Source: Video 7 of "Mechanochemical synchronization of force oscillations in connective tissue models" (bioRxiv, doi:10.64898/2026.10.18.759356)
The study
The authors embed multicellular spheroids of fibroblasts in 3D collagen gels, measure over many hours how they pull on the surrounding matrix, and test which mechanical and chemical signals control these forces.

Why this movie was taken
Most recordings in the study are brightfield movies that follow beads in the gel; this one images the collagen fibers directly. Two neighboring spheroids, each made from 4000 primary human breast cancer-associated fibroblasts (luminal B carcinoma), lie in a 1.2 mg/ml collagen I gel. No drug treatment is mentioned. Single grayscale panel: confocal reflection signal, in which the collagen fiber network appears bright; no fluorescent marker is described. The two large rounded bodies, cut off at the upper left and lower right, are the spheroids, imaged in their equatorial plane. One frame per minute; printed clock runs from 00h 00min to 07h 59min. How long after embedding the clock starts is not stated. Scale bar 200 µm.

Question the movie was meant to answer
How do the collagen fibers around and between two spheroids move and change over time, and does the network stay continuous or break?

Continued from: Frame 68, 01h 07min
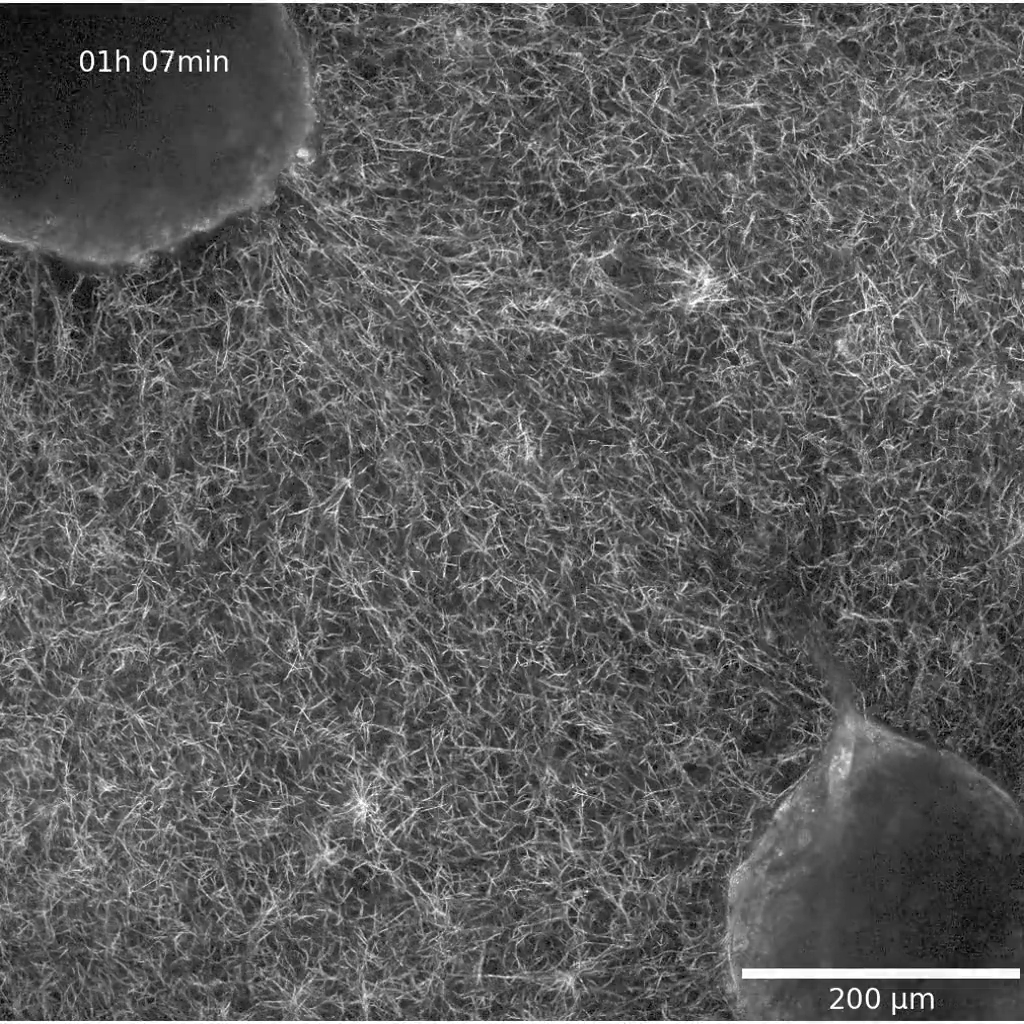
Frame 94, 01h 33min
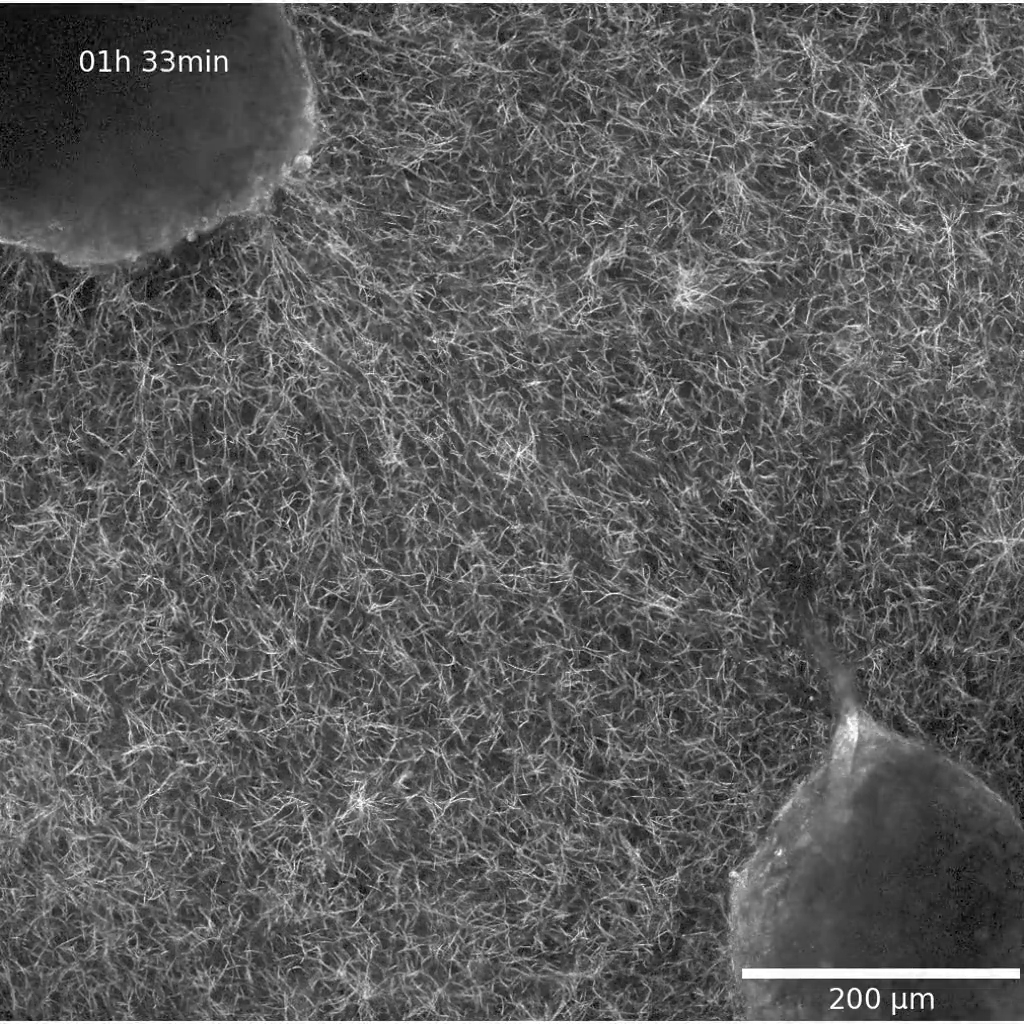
The fibroblasts are aligning collagen well beyond their borders. The fan on the upper spheroid's facing flank persists and reaches deeper into the gel, and fibers farther along the corridor, toward the lower spheroid's peak, lie increasingly along the line joining the two, while the gel left of the lower spheroid stays mostly random. That regional difference favours tension passing between fibers over vertical drift alone, which still swaps fibers field-wide.

Inward movement around the upper spheroid slows: its neighbouring gel gains only about 2 µm by 01h 27min and then slips back by slightly less than 1 µm over the next few minutes. Because all visible sides move outward, this is probably a second, weaker drop in contractile force. Gel beside the lower spheroid moves toward that spheroid by a similar amount at the same time, as if the slack were taken up by the other puller.

The lower spheroid's peak is brighter and narrower, and the streak beyond it is better defined but does not clearly lengthen. Probably cells there are pulling and gathering collagen, though protruding cells remain possible. No dense band spans the gap, and no break appears.

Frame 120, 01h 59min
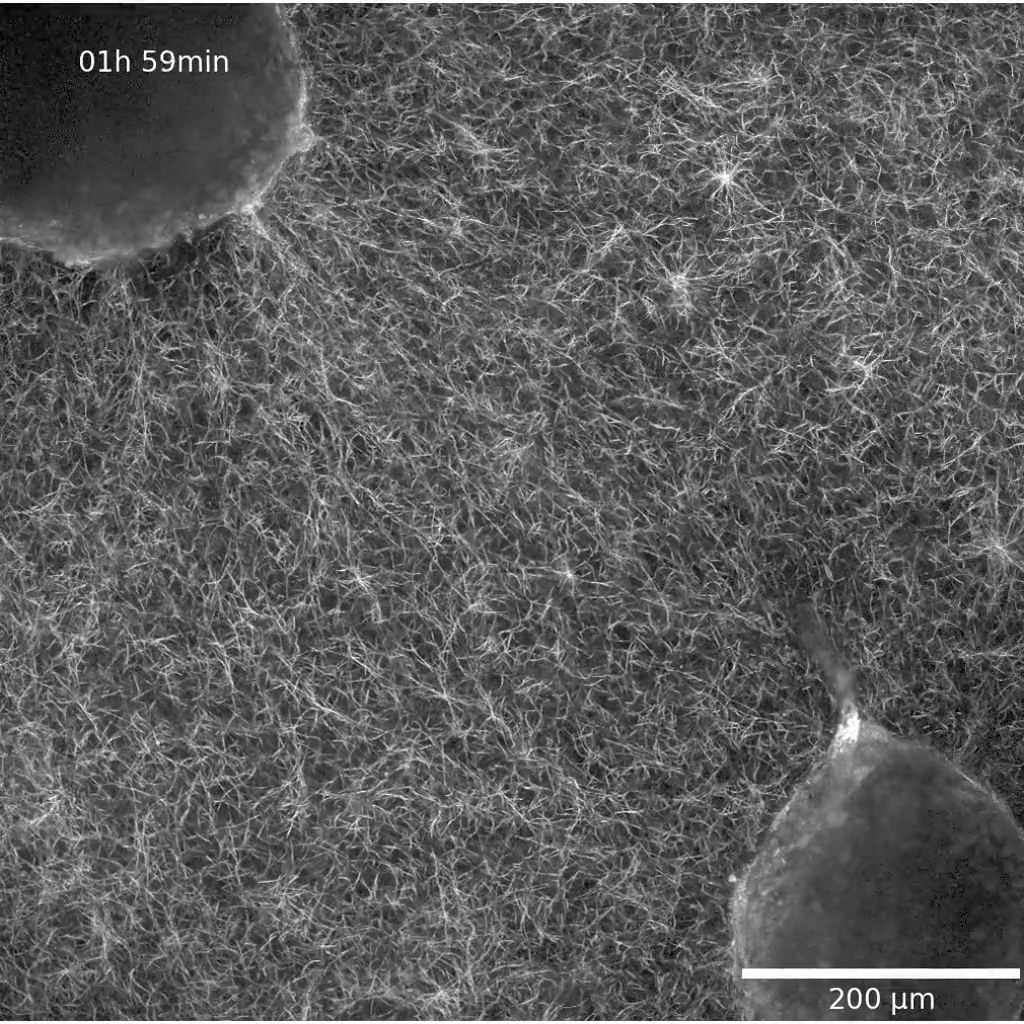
The fibroblasts of the upper spheroid resume pulling and appear to focus it on fewer anchor points. Neighbouring gel moves about 2–5 µm farther inward, most on the flank away from the other spheroid. On the facing flank, the border between two small projections flattens, and the fan converges more tightly on the lower projection from about 01h 42min onward. Probably contractile cells there are gathering collagen through their adhesions, although short protrusions could also make such points. The spheroid's edge recedes slightly, which fits compaction, with some contribution possible from a different section.

The far gel is drawn along: the region holding the large clump beyond the fan moves roughly 3 µm toward the upper spheroid. Since the start, the gel near that spheroid has moved by about 18 µm on average, so this early phase is the main contraction of the network and not just fiber rotation.

The lower spheroid's peak brightens at its base, consistent with compacted collagen, but its streak does not clearly advance. Corridor alignment persists without strengthening steadily. The star left of that spheroid fades, probably by leaving the plane. No break appears.

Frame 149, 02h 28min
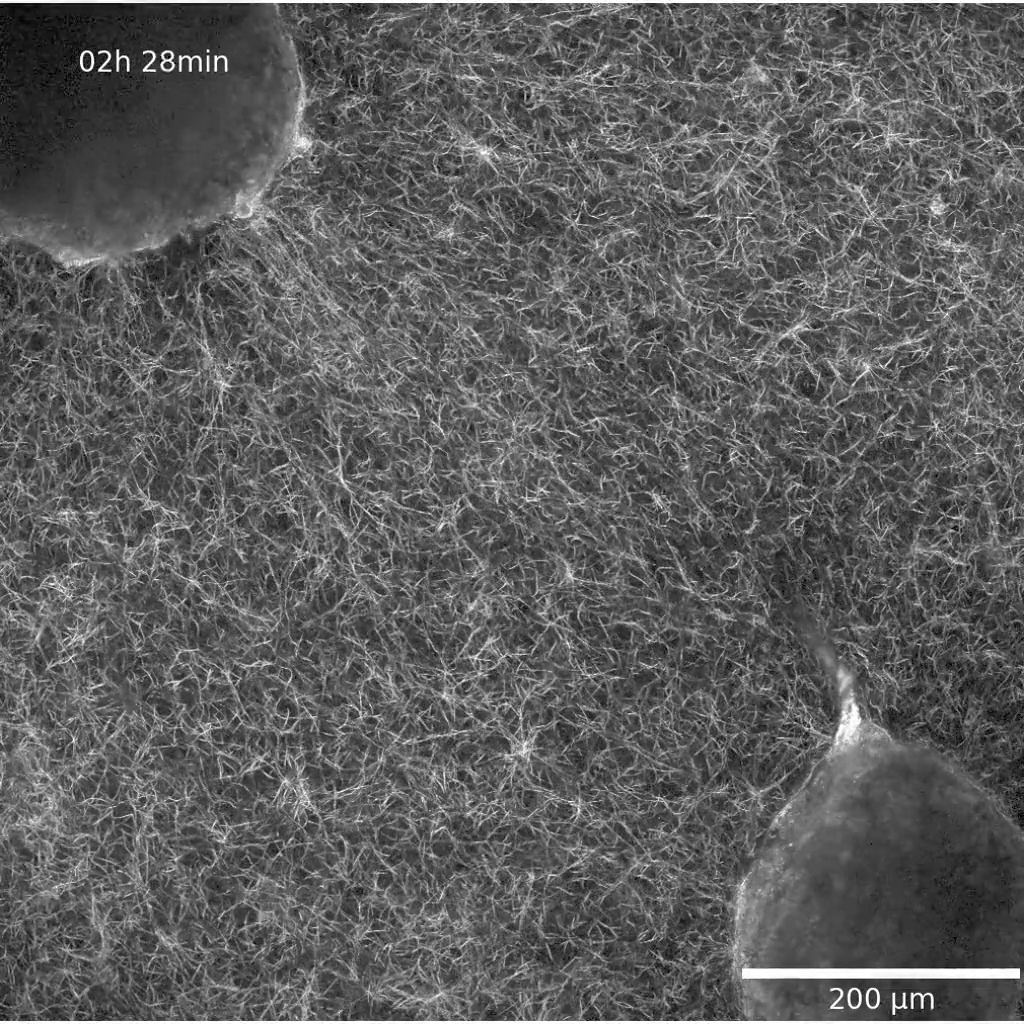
The fibroblasts of the lower spheroid briefly relax and then pull again. From about 01h 59min to 02h 08min the gel on all its visible sides moves outward by 1–1.5 µm, and by 02h 28min it has returned. Such a fast, reversible movement fits a drop in contractile force followed by recovery; a torn network would not be expected to close up again.

The upper spheroid's inward displacement levels off. Its fan becomes denser and more parallel, mostly from about 02h 14min, as the two small projections and the border between them retreat roughly 5–8 µm. Fibers aligning while their anchors recede favour actomyosin pull over outward protrusion, though vertical drift could contribute.

On the lower spheroid, the brightness at the peak gradually spreads up into the streak, which narrows into a neck while its tip stays put. Probably tensed collagen is bundling there, but a cell process wrapped in fibers would look similar. Straighter fibers now continue from the tip toward the upper spheroid, yet stop short of a dense band. The far gel moves by only about 1 µm, so the matrix is no longer being hauled in steadily. No break is visible.

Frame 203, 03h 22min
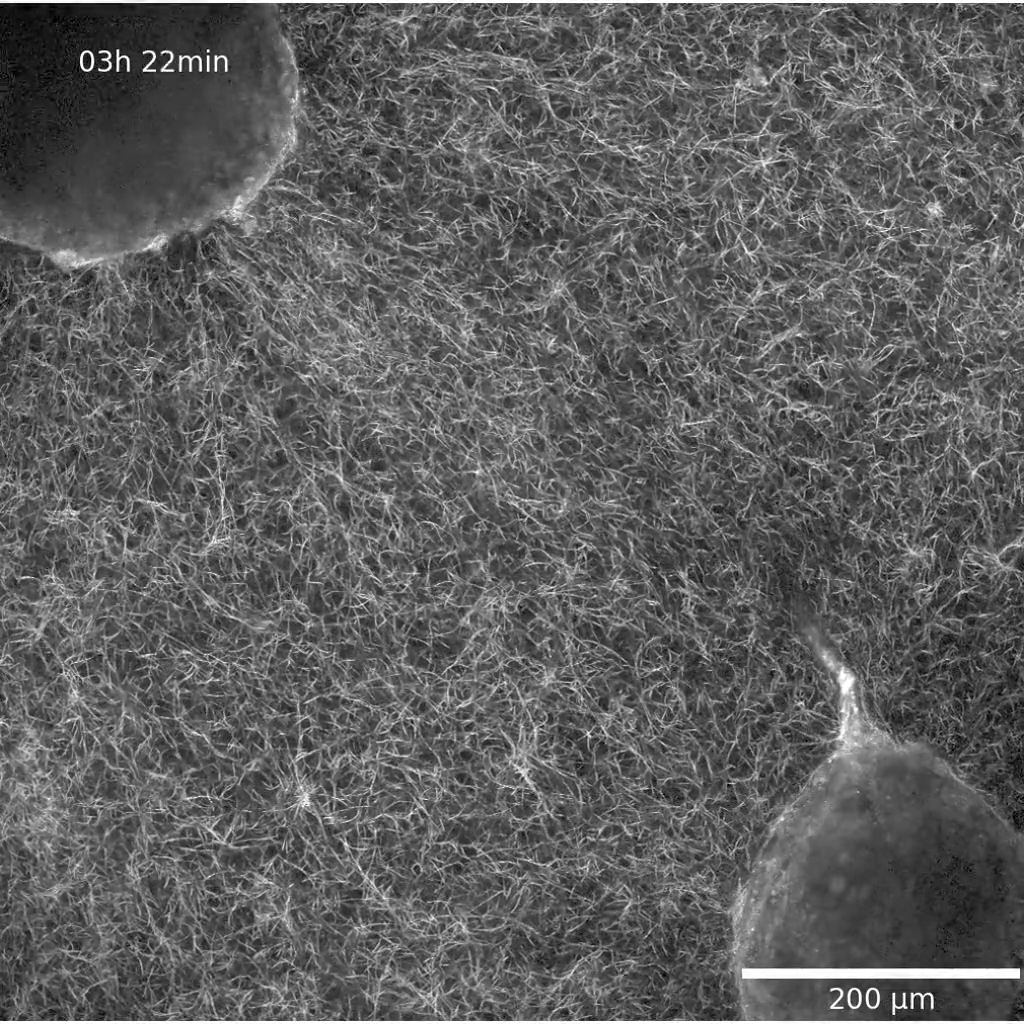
Both spheroids now cycle between letting go and pulling again, while the net displacement of the matrix has reached a plateau. Around 02h 30min to 02h 40min the gel on every visible side of the upper spheroid moves outward by 1–2 µm, and gel beside the lower spheroid moves toward that spheroid by about as much. From about 02h 53min to 03h 03min the roles reverse: gel around the lower spheroid recoils by 1.3–2.4 µm, gel beside the upper one moves inward by about 1 µm, and most of the lower spheroid's loss is regained by 03h 22min. Probably each spheroid's contractile force drops and recovers as a unit, and the continuous network passes the released slack to its neighbour.

The upper spheroid's fan broadens and becomes denser farther from the border, and the upper projection largely flattens into the edge. On the lower spheroid, brightness spreads farther along the neck and its base broadens on one side, but the tip hardly moves; probably more collagen is bundling around an anchored cell process or tensed strand. Beyond the tip a dim patch persists; because fibers still cross it, I would not call it a tear. No dense bridge forms.

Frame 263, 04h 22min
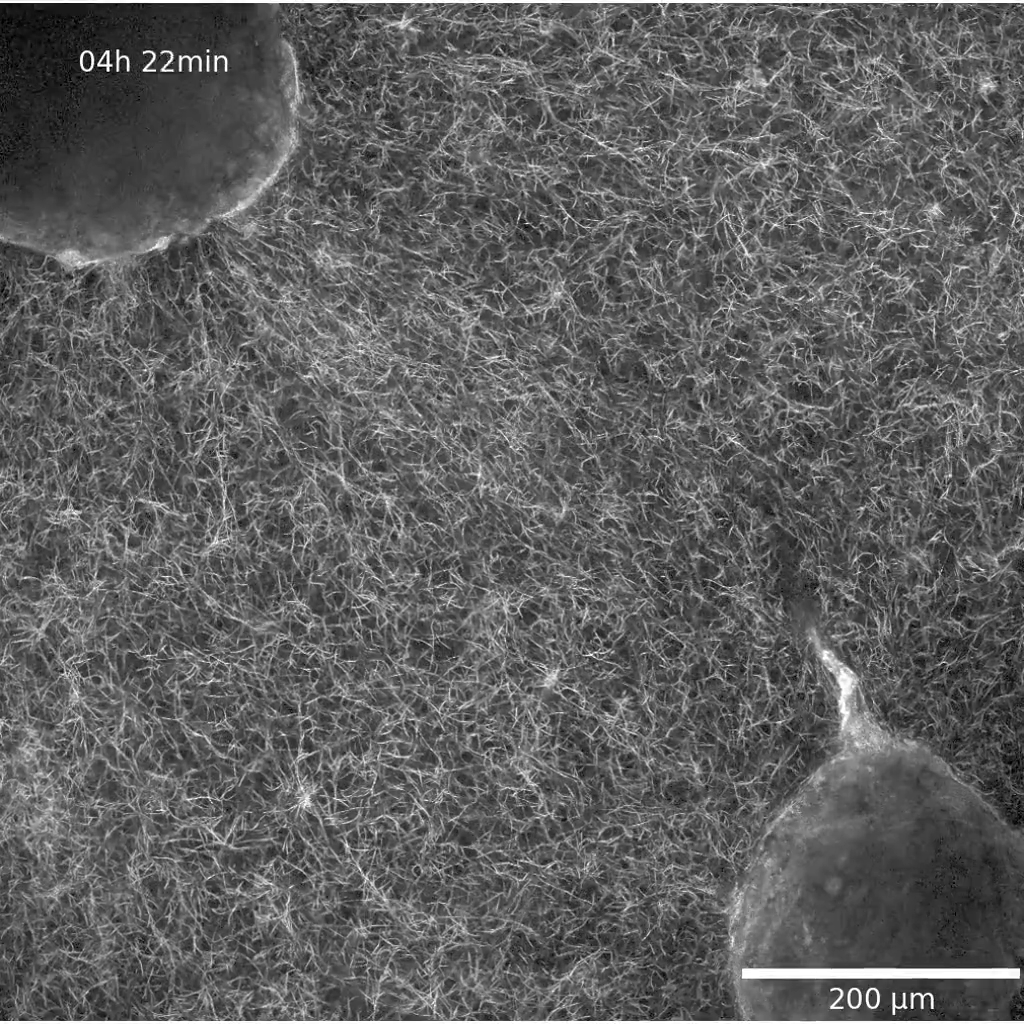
The fibroblasts of the upper spheroid give the clearest release so far. From about 03h 37min to 03h 48min the gel on all its visible sides springs outward by 2–3 µm, while gel on the near and facing sides of the lower spheroid moves about 1.5 µm toward that spheroid; by 04h 22min the upper spheroid has drawn much of it back in. A quick outward recoil with slower recovery fits a synchronised drop and rebuilding of contractile force, and the return argues against a rupture.

The lower spheroid keeps gathering collagen into its anchored strand, which brightens and thickens nearly to its tip while the tip holds position within a few micrometres; this fits bundling under tension better than outward migration. Beyond it, the dim patch gradually lengthens toward the upper spheroid and becomes more sharply fiber-poor, most clearly after about 04h 02min. Collagen drawn into the strand could leave this zone depleted, which would make it a candidate weak point. Fibers tilting out of plane, a weakly reflective cell process or local digestion remain possible, and fibers still flank the patch, so a tear is not established. On the upper spheroid, the lower projection flattens into the border while its broad fan persists.

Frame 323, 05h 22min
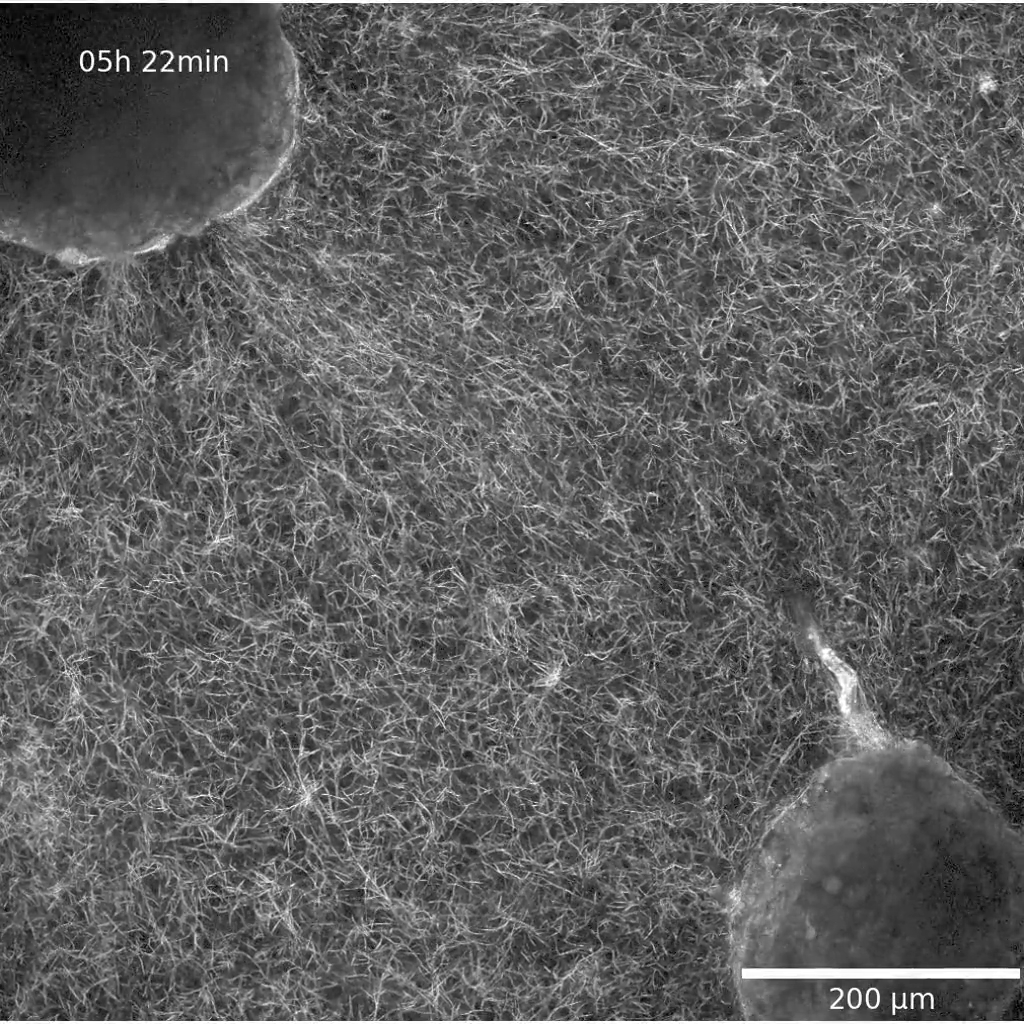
Both spheroids release together early in this hour and then tighten again. From about 04h 24min to 04h 35min gel moves outward by 2–3 µm on the flanks that face away from the gap, and by under 1 µm in the gap itself; over the next three quarters of an hour most of it is drawn back. Coincident release could mean the spheroids influence each other through the collagen, but one shared event cannot show that.

The network ahead of the lower strand holds through this cycle. The dim patch beyond that strand shortens gradually, and fibers again occupy most of its outer part, leaving a small fiber-poor pocket at the tip. That weakens my suggestion at 04h 22min that the patch was a depleted weak point; much of it was probably fibers out of plane, although tension drawing neighbouring fibers in could also refill it.

The strand becomes more evenly bright while its tip stays within a few micrometres, and its base loses its broad side as the adjoining border settles slightly inward. This fits collagen being compacted into an anchored bundle, though a cell process may lie inside. On the upper spheroid, the fan grows somewhat straighter, and fibers converge on a second point farther along the border. No tear or dense bridge appears.

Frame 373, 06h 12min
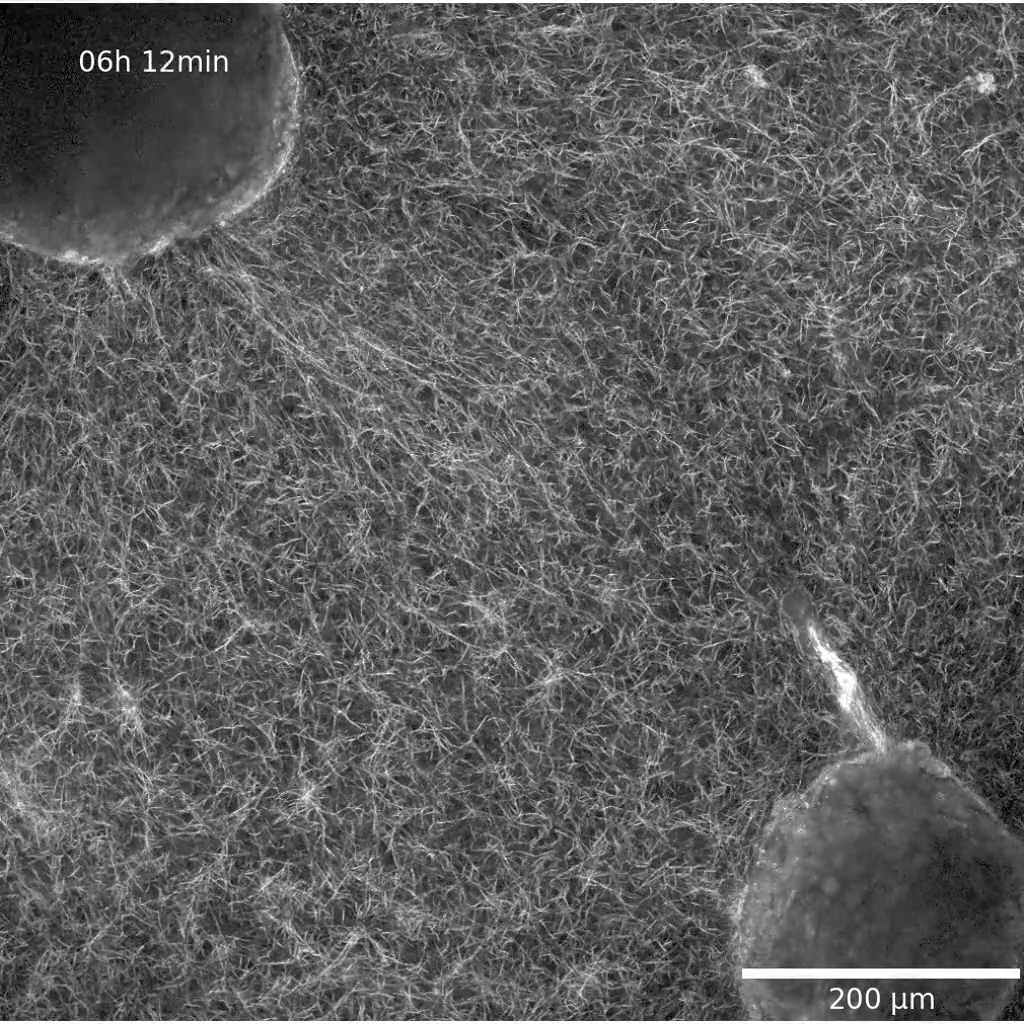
The fibroblasts of the lower spheroid go through another release and recovery. From about 05h 43min to 05h 53min the gel on all its visible sides moves outward by 1–2 µm, and by 06h 12min it has been drawn back; the upper spheroid shows only a faint outward slip, around 05h 22min to 05h 32min.

The strand keeps its kink through this cycle. Between about 06h 02min and 06h 12min it becomes straight, narrower and brighter, its bright end staying within a few micrometres and its base narrowing at the border. A slack collagen bundle pulled between two fixed ends would straighten this way as force rebuilds, but fibers change across the whole field over the same minutes, so the section may simply cut a straighter part.

The pocket at the tip resolves into a smooth, grey, rounded cap about 20 µm across, resembling the spheroid interior. I earlier called it fiber-poor matrix; it is more probably a leading cell or cell process that excludes collagen and anchors the strand, though it does not clearly advance. The upper spheroid's fan gathers into longer, straighter fibers, consistent with tension but seen through the same section change. The corridor remains continuous without a tear or dense bridge.

